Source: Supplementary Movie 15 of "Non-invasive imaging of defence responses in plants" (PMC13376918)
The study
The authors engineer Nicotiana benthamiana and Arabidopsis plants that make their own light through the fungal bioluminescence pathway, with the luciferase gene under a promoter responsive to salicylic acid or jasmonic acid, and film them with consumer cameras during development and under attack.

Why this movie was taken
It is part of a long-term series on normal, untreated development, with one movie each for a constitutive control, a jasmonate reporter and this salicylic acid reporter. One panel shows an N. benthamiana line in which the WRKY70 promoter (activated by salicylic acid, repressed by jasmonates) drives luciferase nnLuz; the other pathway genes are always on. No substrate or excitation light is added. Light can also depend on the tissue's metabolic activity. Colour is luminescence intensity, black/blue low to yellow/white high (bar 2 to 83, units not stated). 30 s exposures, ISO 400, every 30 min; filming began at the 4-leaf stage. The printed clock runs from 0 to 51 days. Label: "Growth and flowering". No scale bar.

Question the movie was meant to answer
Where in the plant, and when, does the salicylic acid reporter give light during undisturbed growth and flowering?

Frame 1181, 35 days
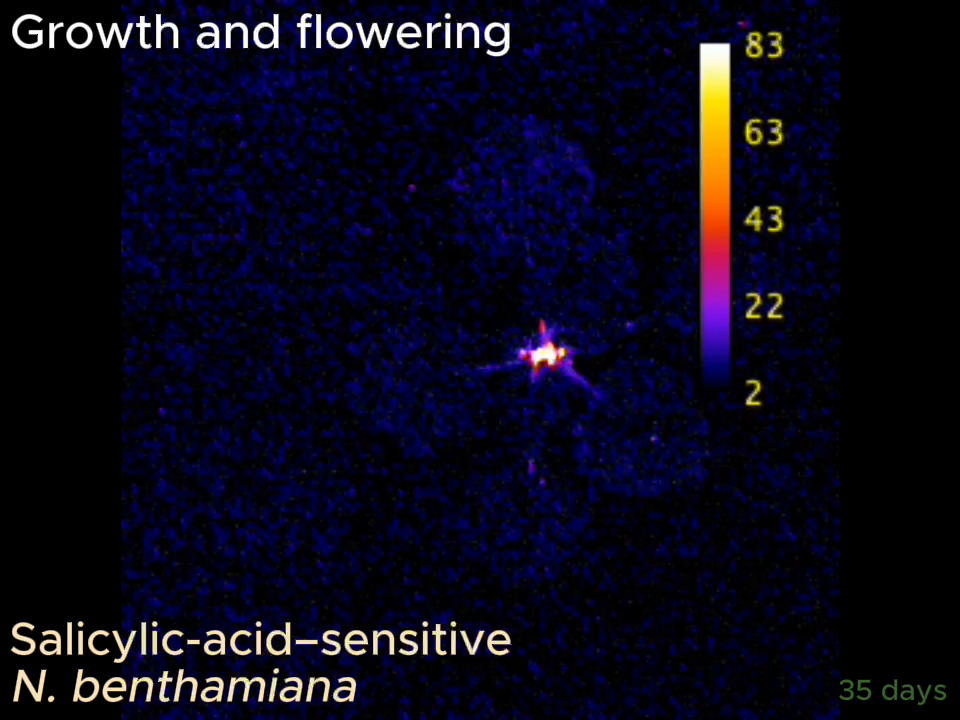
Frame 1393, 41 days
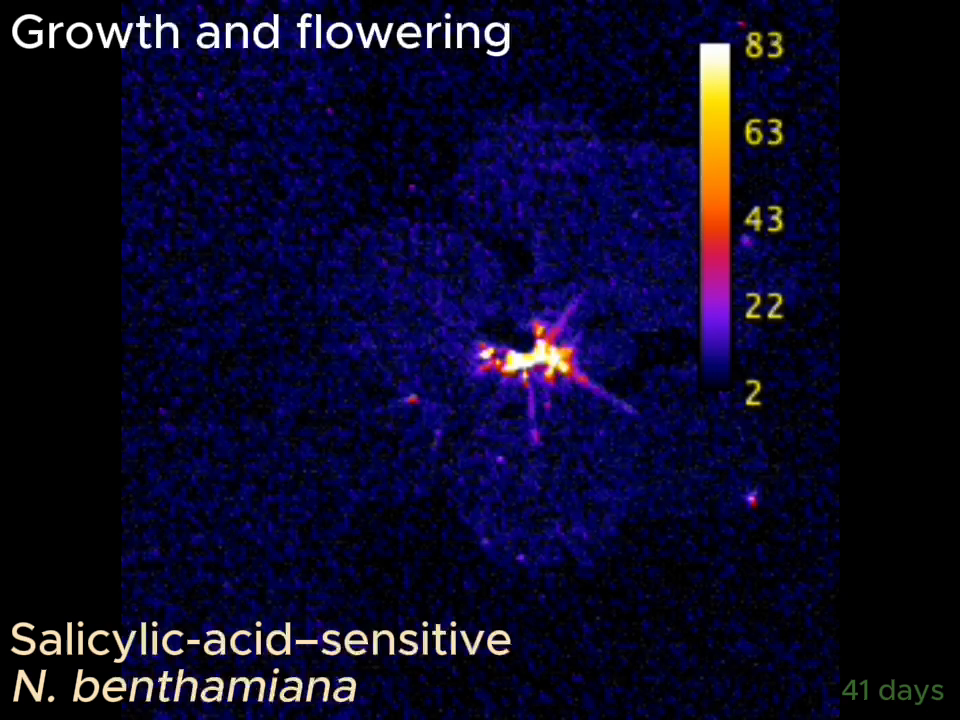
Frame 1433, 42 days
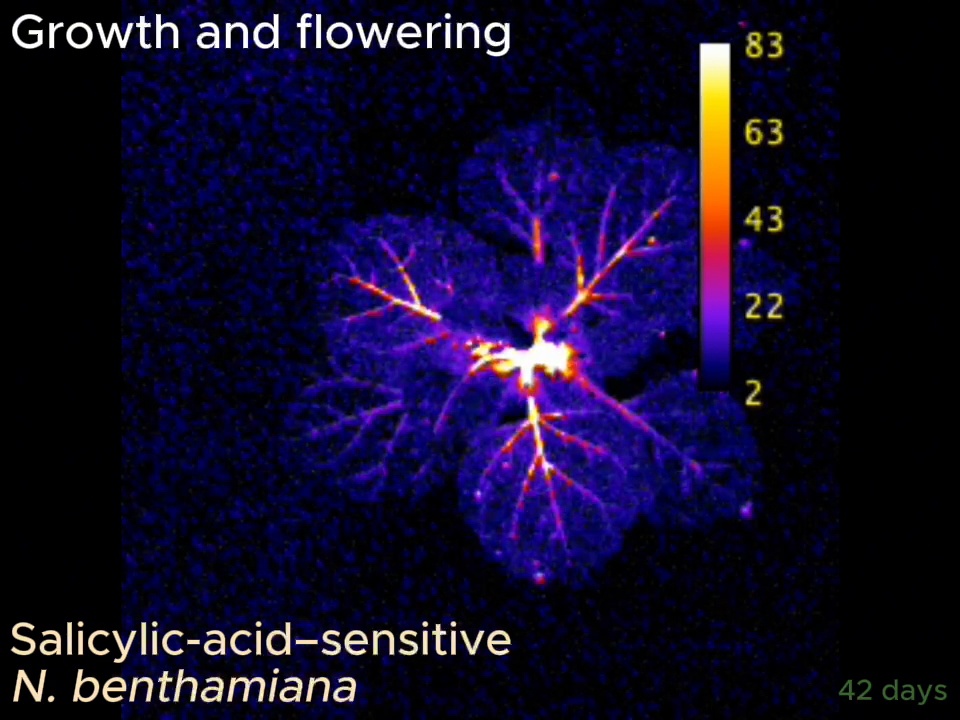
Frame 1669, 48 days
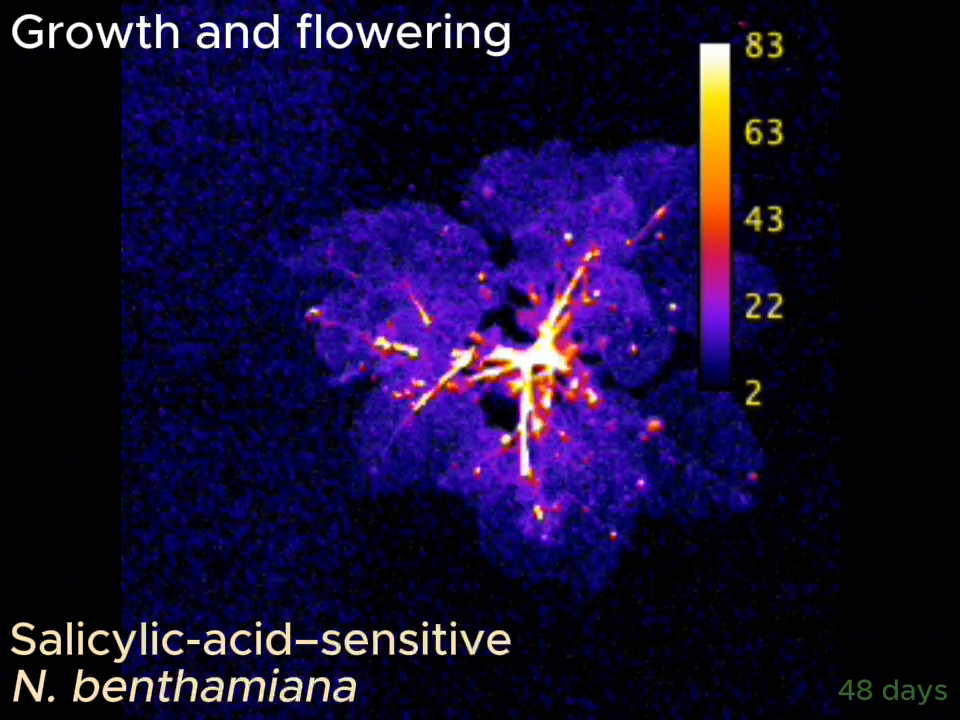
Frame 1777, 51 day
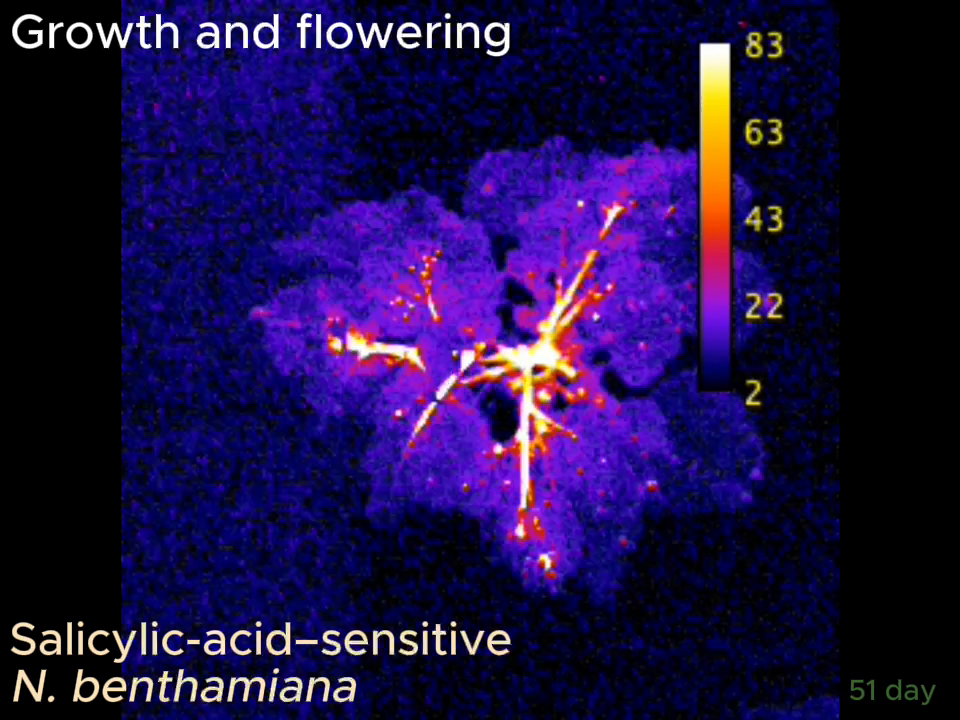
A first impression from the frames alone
Transient salicylic acid reporter flare in the veins of the whole plant, without applied attack. Seen: at frame 1397 the blades are faint and veinless. By 1433-1451 midribs and side veins are bright in at least six leaves, some near the top of the scale, while tissue between veins stays much dimmer. The network then fades and little is left by 1612. The notes found no matching event in the constitutive plant over the same hours, so a general luciferin surge is less likely. Known: veins carry long-distance signals and are rich in phenylpropanoids, which feed both this light pathway and, in part, salicylic acid. Inference: this could be a self-resolving, vascular-restricted WRKY70 activation (water status, roots, soil microbes or a mobile signal), or a precursor surge limited to this plant. It is the event least explained by normal growth.

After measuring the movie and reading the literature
All leaf veins light up together, then fade
In one untreated plant carrying a salicylic acid light reporter, the veins of six measured leaves brightened together within about half a day and dimmed over the following days, but the movie cannot show whether the cause was the hormone, the light-making fuel, or something done to the plants.

The salicylic acid (SA) reporter plant spends most of six weeks with light at its shoot tip and faint blades. Early on day 42 the veins of its expanded leaves turn on together. In 6 of 6 leaves measured, vein light rises three- to 7.6-fold on the bar scale, while blades between veins rise only from about 5-7 to 10-13. The empty field is unchanged and the picture does not shift, so this is the plant and not the display.

The six leaves reach half-rise within about one sampling step, and base, middle and tip rise in parallel. That is unlike slow spread from one leaf; spread faster than a few hours is not excluded. By frame 1533, veins in four leaves are near half of plateau and two are slower; an inner window and the shoot tip stay bright. The event is partly transient and partly a step.

The first reader was right that the constitutive plant has no matching vein flare. At the onset vein contrast falls in both control plants (x0.81 and x0.76), against x2.80 here. But the plants may share cues. Four days earlier a single leaf of the SA plant lit its veins as the constitutive plant recovered from visible drooping, which I infer was rewatering. After the day-42 onset the constitutive plant's daily peaks grow and the jasmonate plant dims. Against this, only one of three SA-plant vein events matches a clear event in a control plant: day 42 had just a slight droop, the constitutive peak came later, and other dips and recoveries brought no flare.

Insects remain possible. The authors report abundant whiteflies in a facility, and bites give bright spots in this line. Spots precede the flare here, but the sampled whitefly movie shows no synchronous vein network.

The paper reports that this line's leaf vasculature is brighter than the jasmonate line's and shows lit midribs in stills. It neither describes nor plots the flare. Vein light is known; the abrupt, coordinated timing, in one plant, is what is left as new.

Mechanism is untested. Light here is luciferase times fuel times metabolic state. The deciding test is to rewater or feed several SA-reporter and constitutive plants on a known schedule, and measure nnLuz, WRKY70, SA and hispidin in dissected veins.

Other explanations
A. FUEL OR METABOLIC SURGE IN ALL PLANTS (about 15% as the whole cause). For: constitutive median rises 113 to 137. Against: at the onset ridge contrast falls in 2 of 2 control plants (x0.81 and x0.76) while the SA plant's rises x2.80. A surge confined to this plant's veins is not excluded, because fuel and reporter are read in the same light.

B. INSECT OR MICROBE-TRIGGERED SYSTEMIC RESPONSE (about 20%). For: whiteflies are abundant in one of the authors' facilities and bites give bright spots in SA plants; spots are present here before the flare; detected peaks go from 0-1 (1213-1265) to 10 (1417) to 77 (1453). Against: many peaks at 1453 are beads along lit veins, so the count is contaminated; the sampled whitefly movie shows spots and brighter young tissue, not a synchronous vein network; no insect can be seen here.

C. DEVELOPMENTAL STEP near flowering (about 15%). For: apex light stays high and the inner mid-left window does not fade. Against: abrupt, simultaneous in leaves of different ages, and outer-leaf veins fade.

D. DISPLAY, EXPOSURE OR REGISTRATION ARTEFACT (under 3%). Flat empty field, no shift, vein-specific.

E. LOSS OF JASMONATE REPRESSION OF WRKY70 (about 10%). For: the jasmonate plant dims from about 1425. Against: a different plant, slow decline, large daily swings.

Figures overlap, because B, C and E could all act through the promoter.

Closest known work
PMC13376918 (source; opened) is the nearest and the only paper opened. Same: vein-biased light in undisturbed pWRKY70-nnLuz N. benthamiana; and a systemic vein signal at 12-14 h after Pectobacterium infiltration, but in the jasmonate reporter. Left as new: the abrupt, near-synchronous timing across 6 leaves of one plant and the later fading.

Not opened, openings only: PMC7164954 (auto-luminescent reporters for gene expression and hormones; no vein transient in the opening). PMC10363767 (more caffeic acid and hispidin brighten autoluminescence, which keeps fuel supply a live rival). PMC13507895 (PR1:RUBY reporter, applied inducers).

Three searches gave no report of a spontaneous whole-plant vein flare; this is weak evidence of absence.

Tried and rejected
Display gain or exposure step: rejected by the flat empty field. Whole-image shift: none in this movie. Slow wave from base to tip: no consistent order at 4-frame sampling; faster spread not excluded. Strong wilting and rewatering just before day 42: only a small dip at 1405. A check used wrong bar limits and was replaced by a check. Jasmonate-plant leaf windows in checks were placed off target and are not used; a check repeats the measure with the located centre. A check failed. The control measure does find events in the controls (x2.2 constitutive, x1.99 jasmonate), so their null at 1417-1433 is meaningful. It did not rank the smaller one-leaf flare of 1265-1277 among the SA plant's top five, so small local flares would be missed by it. Movies 10 and 12 were judged from 15 frames each. The tool budget was used up before another paper or movie could be opened.

